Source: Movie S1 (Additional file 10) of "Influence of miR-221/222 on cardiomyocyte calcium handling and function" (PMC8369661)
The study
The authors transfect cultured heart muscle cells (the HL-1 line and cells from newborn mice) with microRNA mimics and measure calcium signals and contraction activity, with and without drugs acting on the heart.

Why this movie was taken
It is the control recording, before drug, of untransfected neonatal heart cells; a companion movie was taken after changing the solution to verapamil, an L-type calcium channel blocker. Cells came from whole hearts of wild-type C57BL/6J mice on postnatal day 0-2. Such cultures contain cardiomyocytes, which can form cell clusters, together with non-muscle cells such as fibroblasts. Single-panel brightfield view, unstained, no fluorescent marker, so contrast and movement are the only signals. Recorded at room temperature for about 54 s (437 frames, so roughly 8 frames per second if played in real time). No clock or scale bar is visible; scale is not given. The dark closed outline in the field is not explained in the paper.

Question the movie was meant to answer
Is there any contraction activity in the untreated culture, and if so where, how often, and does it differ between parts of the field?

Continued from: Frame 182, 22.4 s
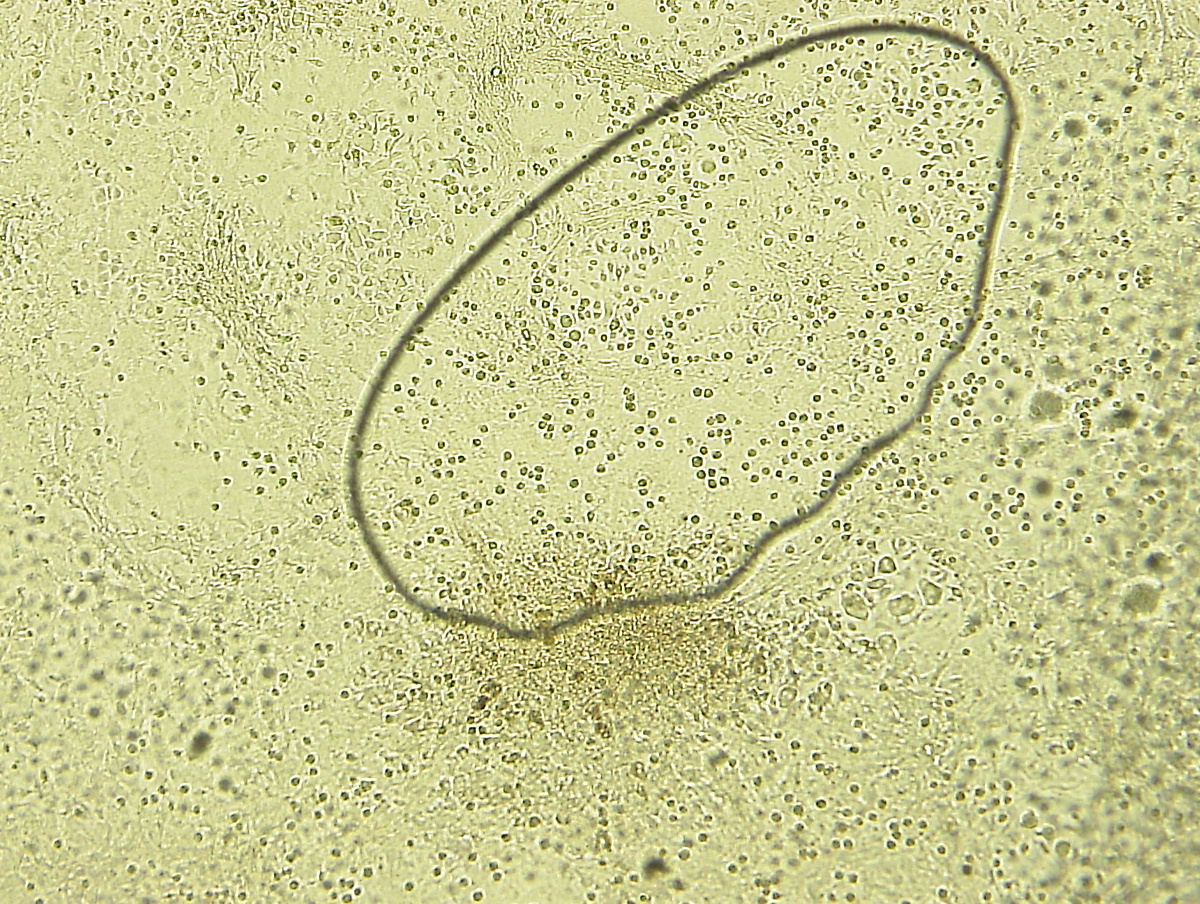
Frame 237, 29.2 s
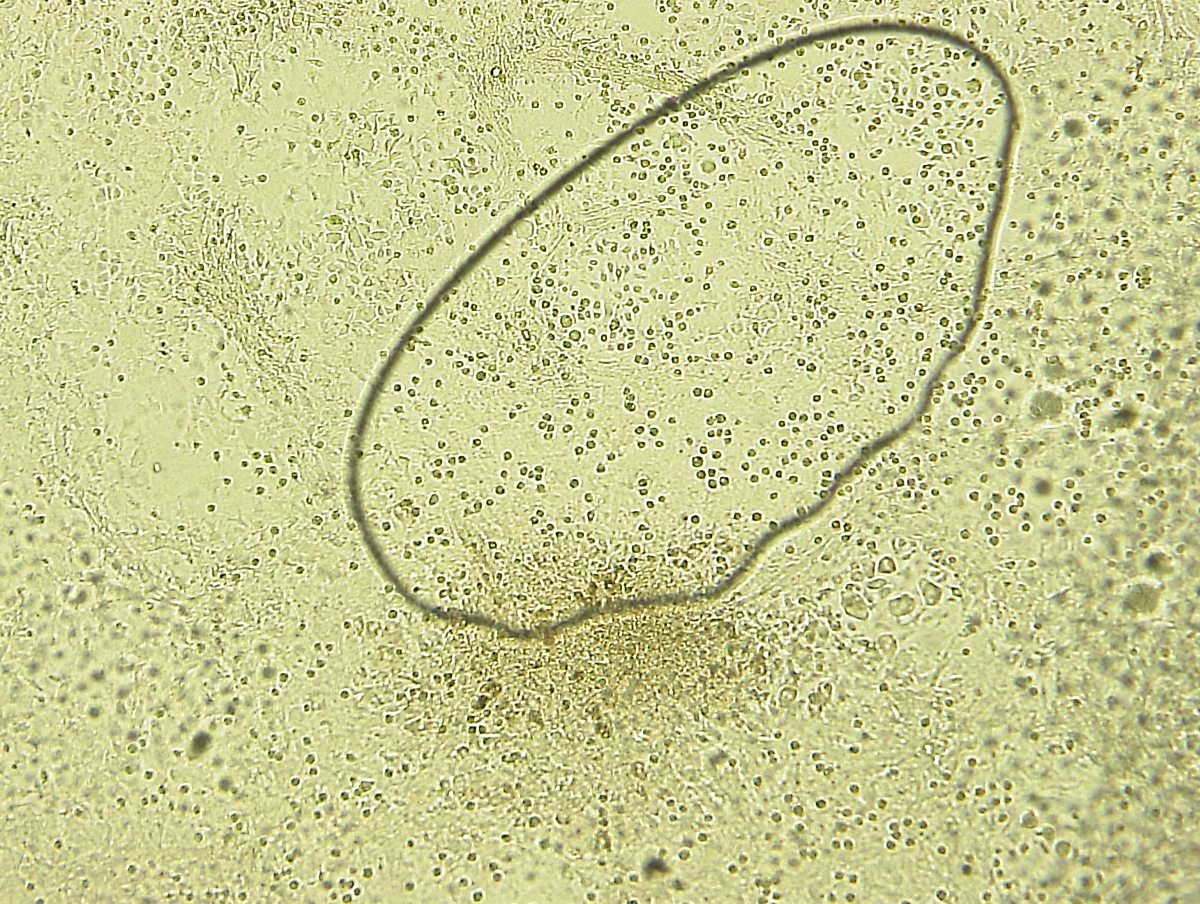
The dense cluster beats seven times here, at 23.5, 24.9, 25.4, 26.5, 26.8, 28.2 and 28.5 s, and is relaxed at 29.2 s. The first follows the 22.3 s twitch by 1.2 s. After that it beats in close pairs, 0.25 to 0.5 s apart, with about 1.1 to 1.5 s between pairs. Each time its flanks draw inward and let go while the outline and isolated round cells stay put.

Repeated pairing suggests that each pacemaker beat is followed by an extra excitation, perhaps a second focus, a circuit that returns to excitable tissue, or an after-depolarisation linked to calcium release. Which of these applies cannot be told without voltage or calcium. The patch inside the outline gives only one twitch per pair, so early excitations probably fail to reach it or find it refractory.

The cluster returns to the same resting shape after every beat, with no sign of progressive contracture or detachment. The far band continues steadily, every 1.0 to 1.2 s and without pairs, and the outer bundle beats mostly close to it, so paired beating is not a feature of the whole culture.

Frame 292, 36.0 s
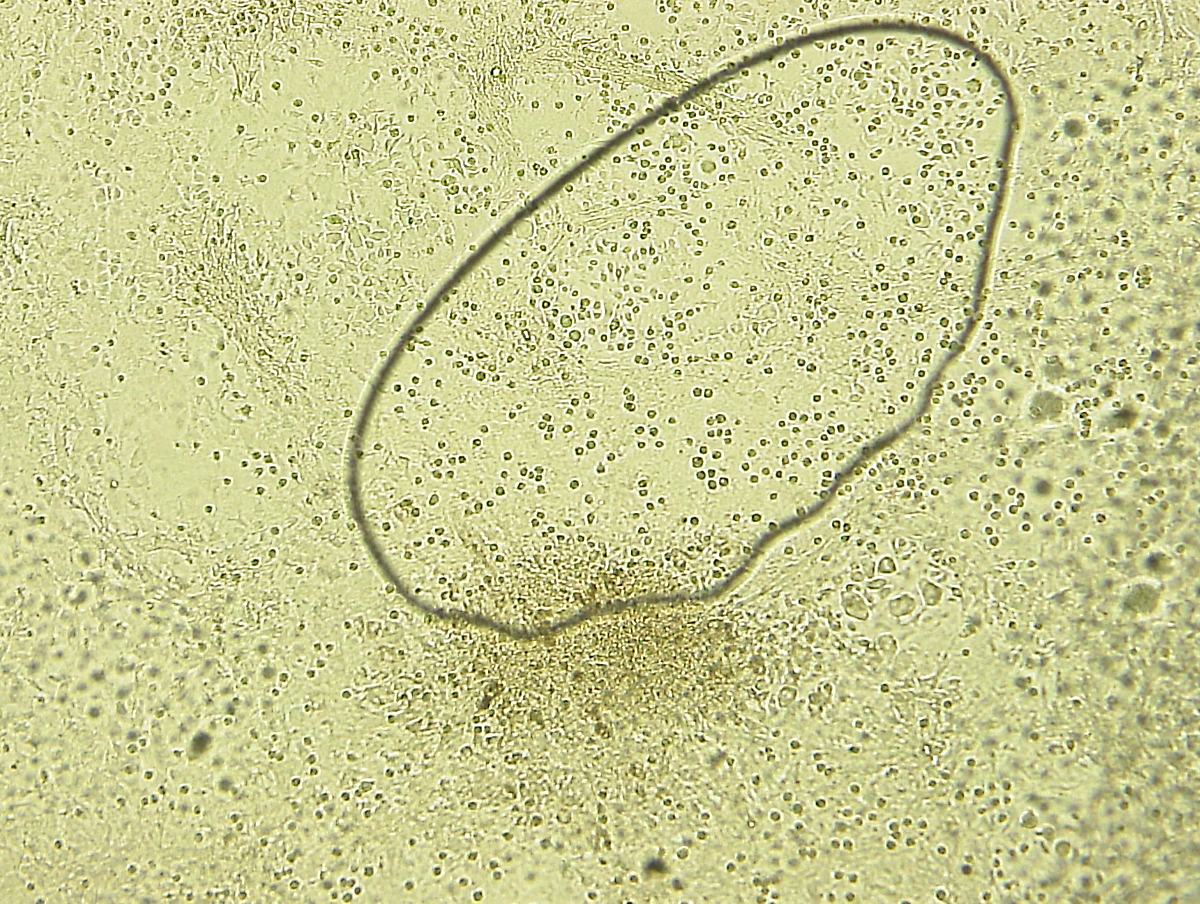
The dense cluster contracts seven times in this interval, at 29.8, 31.2, 32.3, 33.1, 33.4, 34.7 and 36.0 s, so beating persists well into the second half of this control recording. At 36.0 s its tissue has bunched and darkened, its side margin is denser, and the dark patch in its upper part has become less distinct, the same pattern as the clear beat at 19.2 s. The outline and isolated round cells hold their positions, which points to local shortening.

Reaching a similar compact shape suggests that the same coupled muscle is recruited each time, probably with enough calcium reloaded into the sarcoplasmic reticulum to drive the myofilaments. Most intervals are 1.1 to 1.5 s, but the 33.1 s beat comes early and is followed by another 0.4 s later, so the rhythm stays irregular. Relaxation after the 36.0 s beat is not yet seen.

The far band shortens six times, at a steady 1.1 to 1.2 s, and the outer bundle twitches within about an eighth of a second of it each time, with one extra twitch at 32.6 s. Their rate is close to the cluster's, so the sites drift in and out of step.

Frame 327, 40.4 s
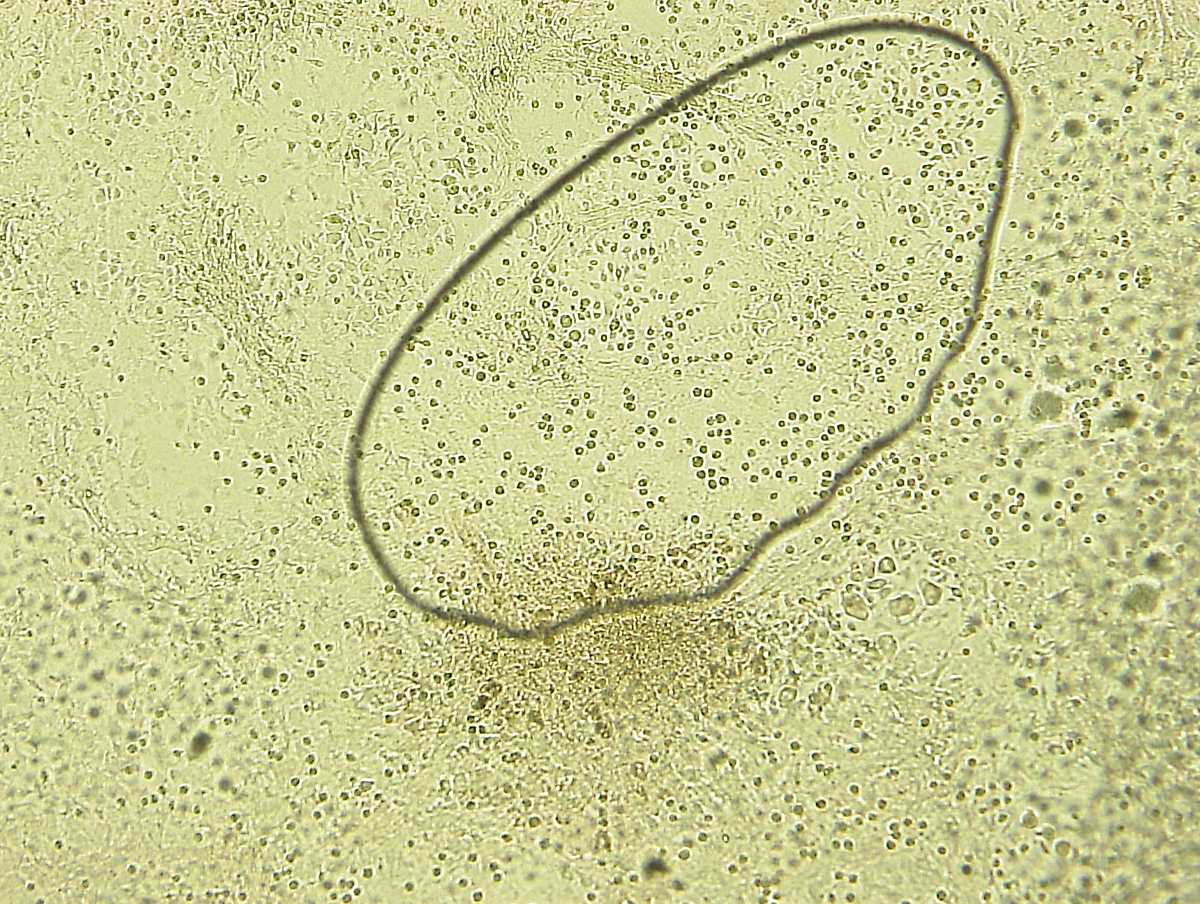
The dense cluster relaxes after its 36.0 s contraction and beats four more times, as two close pairs at 37.2 and 37.5 s and at 39.0 and 39.3 s, before resting at 40.4 s. Between beats its tissue is looser and the dark patch in its upper part stands out again, while the outline and isolated round cells hold their places. Within each pair the tissue re-extends before it shortens again, so calcium is probably cleared and the channels recover within a few hundred milliseconds.

The patch inside the outline gives one twitch to each pair, at 37.3 and 39.3 s. It therefore seems to be coupled to the cluster, but not to follow its early extra beats.

The return to the same loose shape after 36 s argues against rundown or contracture. The far band keeps its own steady beat at 36.8, 38.0, 39.1 and 40.4 s, and is contracted at 40.4 s when the cluster is relaxed. That opposite phase shows that the band is active muscle in its own right, probably elongated cardiomyocytes, not tissue pulled by the cluster.

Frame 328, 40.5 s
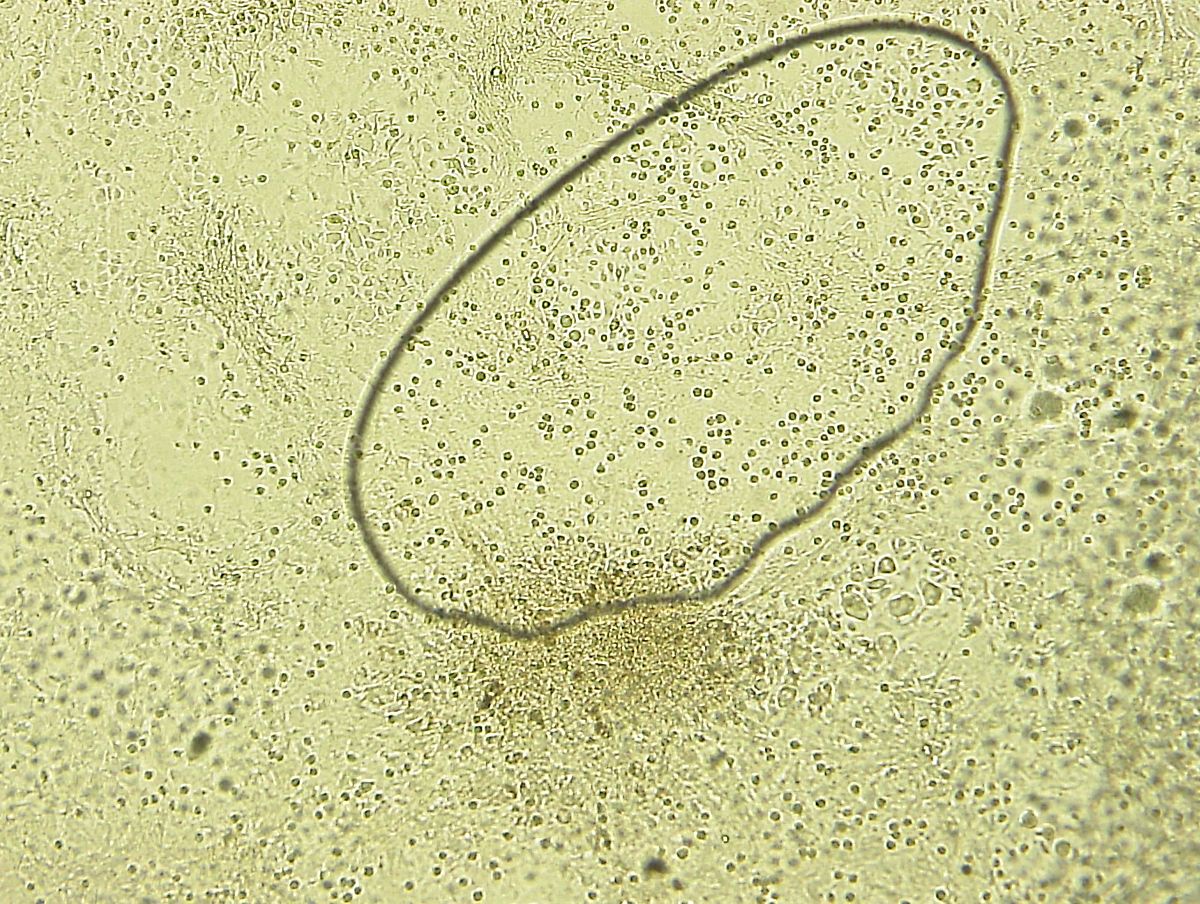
The dense cluster contracts again, and its shortening is already visible one frame step, about an eighth of a second, after it looked relaxed. By 40.5 s its tissue has darkened and bunched, its side margin is denser and the dark patch in its upper part has faded into the surrounding tissue. Cells on every flank shift toward its middle, a dark cell clump and a pair of round cells among them, while the outline and distant round cells stay put, so the pull is local.

So abrupt an onset, across the whole cluster, fits muscle cells excited almost together, probably through gap junctions, with L-type calcium entry triggering store release nearly in step. The two side flanks move similarly, and the flank facing away from the outline moves least, perhaps because it is better anchored or contains less muscle.

This beat comes about 1.2 s after the one at 39.3 s. The far band, contracted a frame step earlier, is now letting go, and the outer bundle shortens in the same frame as the cluster. A patch beyond the large clear cells also draws in toward its own centre with the cluster, so it is probably muscle excited along with it.

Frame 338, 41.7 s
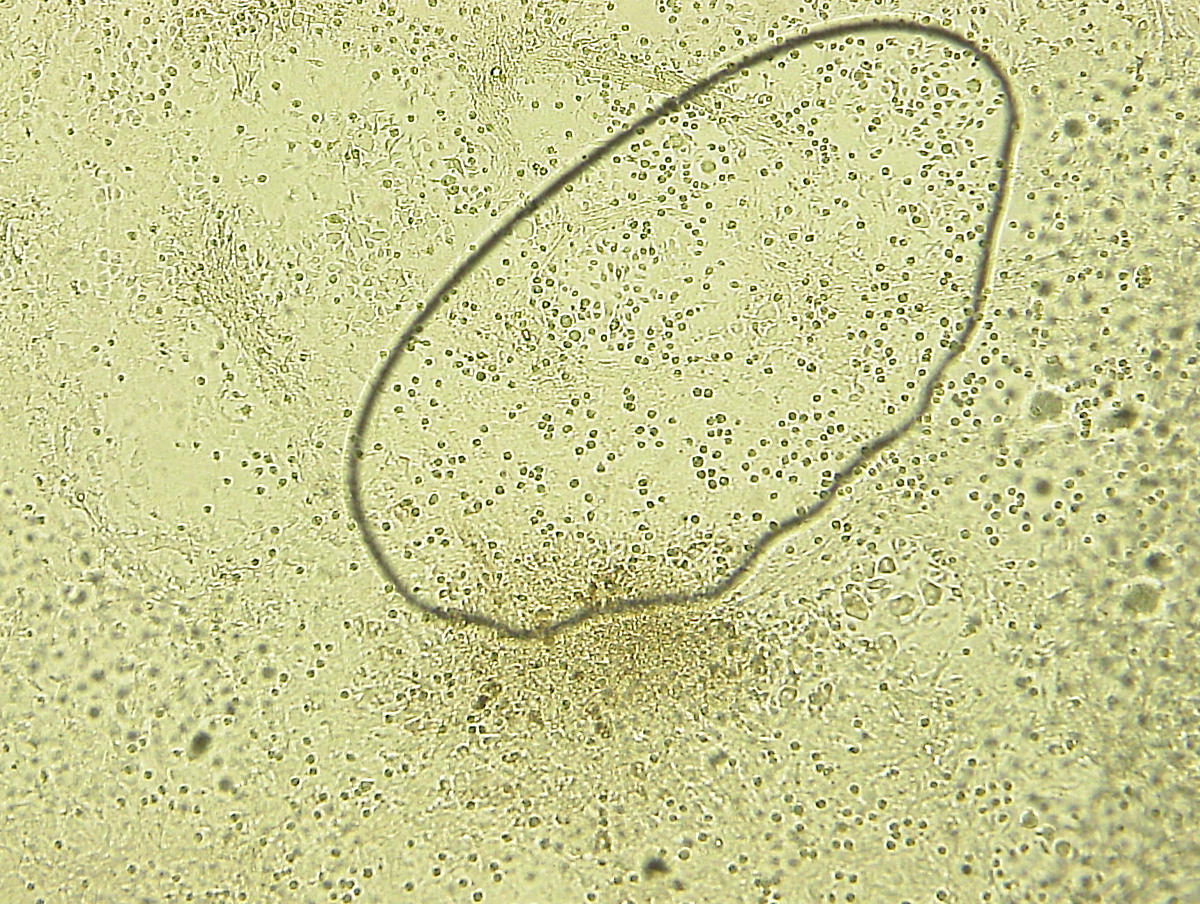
The dense cluster lets go of its 40.5 s contraction almost at once, and is back near its resting shape one frame step later, at about 40.6 s. Its tissue is paler and looser, the side margin has lost its dense edge and the dark patch in its upper part stands out again, while the outline and isolated round cells stay put. Since the cluster was still relaxed one frame step before 40.5 s, shortening and nearly all of the release fit within about a quarter of a second. Calcium is probably cleared quickly enough for cross-bridges to detach together.

The cluster then rests through 41.7 s, with no extra early beat this time. Pacemaker cells are probably drifting toward threshold meanwhile. The patch inside the outline twitches at 40.6 s, one frame step after the cluster, as it often does.

The far band contracts at 41.6 s and the outer bundle at 41.7 s, both while the cluster is at rest. Their shortening is therefore their own, and the short lag between them fits excitation passing from one to the other or from a shared source.

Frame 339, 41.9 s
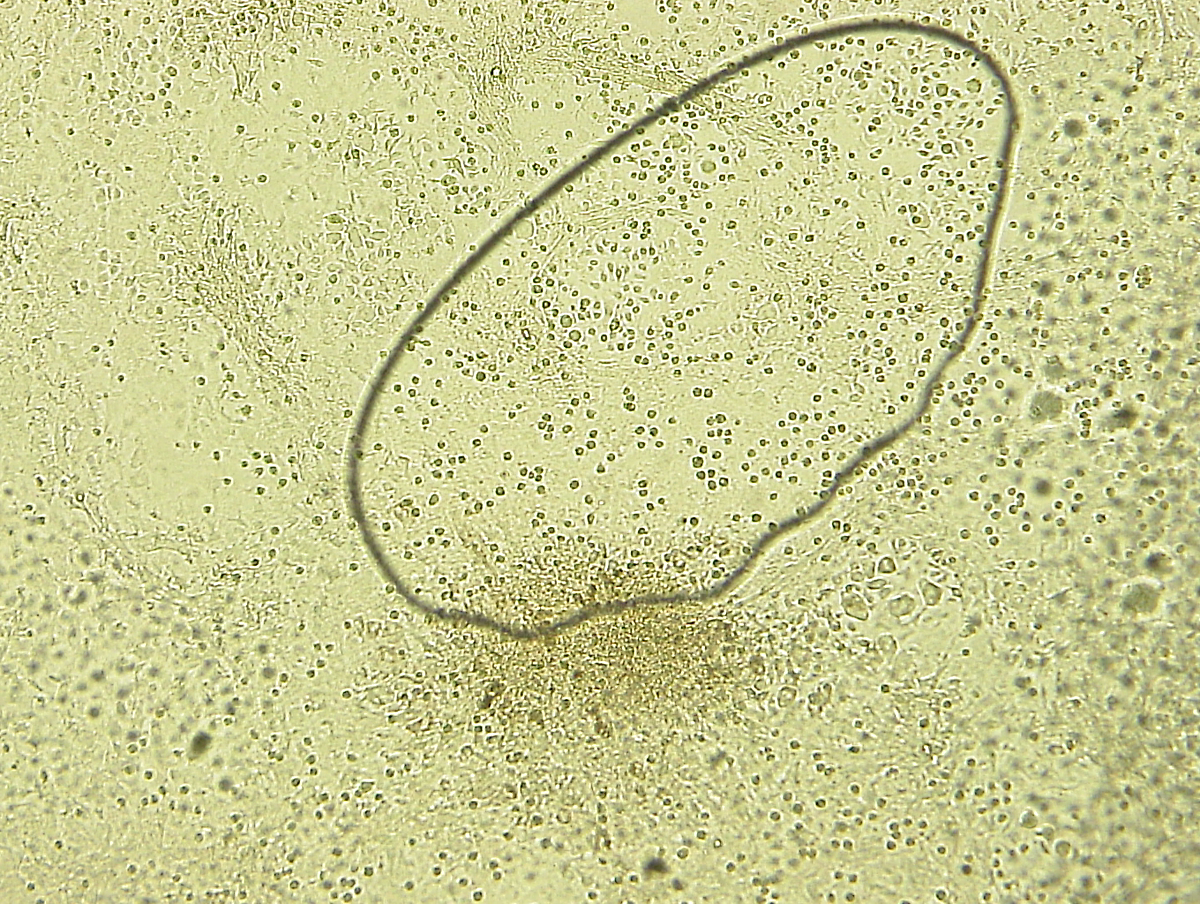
The dense cluster beats again, 1.4 s after its 40.5 s contraction. By 41.9 s its tissue has darkened and bunched, its side margin is denser and the dark patch in its upper part has merged into the surrounding tissue. Cells on all its flanks shift inward, least on the flank facing away from the outline, while the outline and distant round cells stay put, matching the previous beat in pattern and size.

Between these beats the muscle was resting while pacemaker cells probably depolarised toward threshold, allowing L-type channels to recover and the sarcoplasmic reticulum to reload. An interval of 1.4 s corresponds to about 44 beats per minute at this moment, if playback is real-time. It is also the commonest spacing between the cluster's unpaired beats so far, so it probably reflects the cluster's basic pacemaker rate, with the close pairs added to it.

The cluster contracts just after the far band and the outer bundle have twitched. The patch beyond the large clear cells contracts with the cluster.

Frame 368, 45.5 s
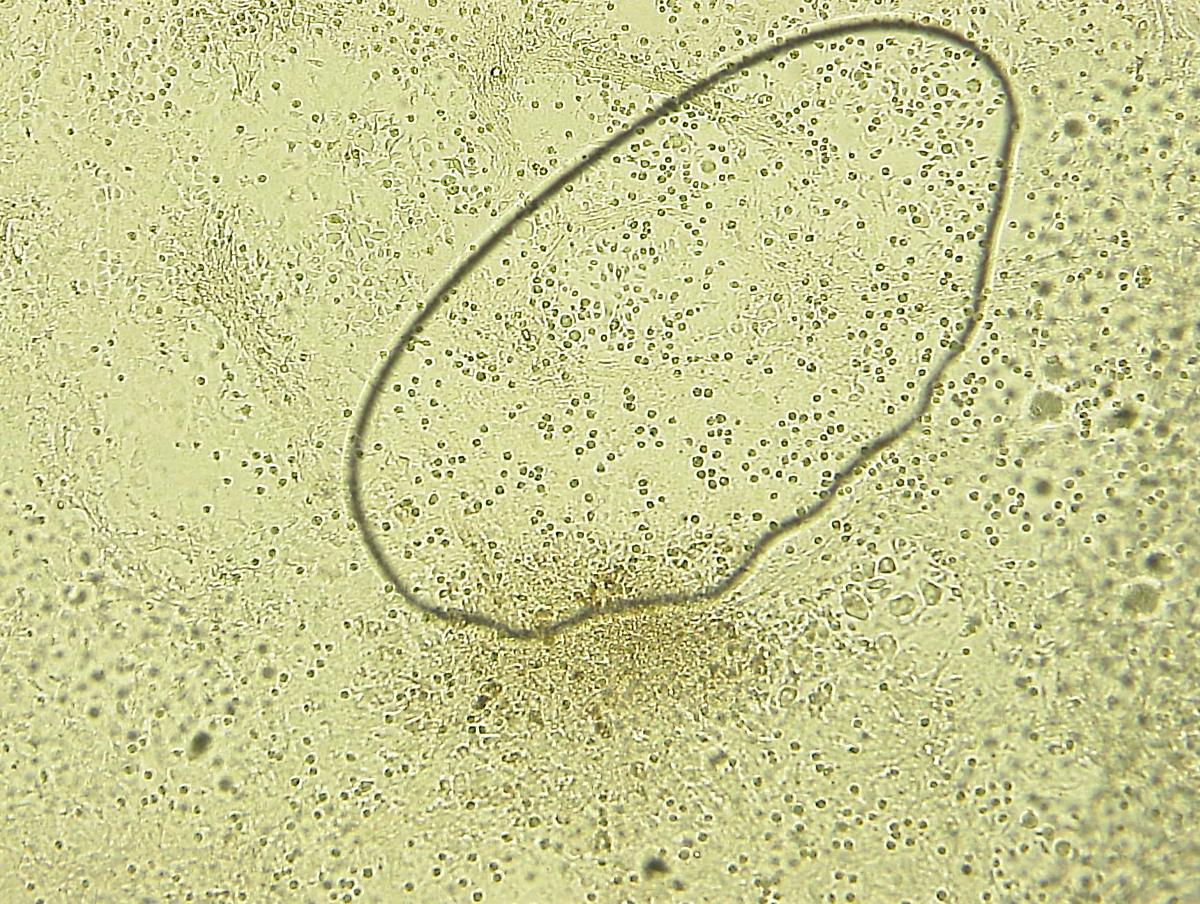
The dense cluster relaxes after its 41.9 s beat and contracts twice more, at 43.1 and 44.3 s, before resting at 45.5 s. Both intervals are 1.2 s and neither beat is followed by an extra one, so for the moment the cluster beats evenly, at about 48 per minute if playback is real-time. Between beats its tissue is paler and looser, its side margin loses the dense edge, and its flank cells return outward, while the outline and distant round cells stay put. The myofilaments therefore release fully each time, probably as calcium returns to the sarcoplasmic reticulum.

The far band contracts at 42.9, 44.1 and 45.3 s, each time followed about an eighth of a second later by the outer bundle. The cluster's two beats come about a quarter of a second after the band. So constant an order over several beats suggests that the sites are weakly coupled here, perhaps through poorly conducting cells between them. Similar free-running rates that happen to line up would look the same over so few beats.

The patch inside the outline again twitches one frame step after the cluster.

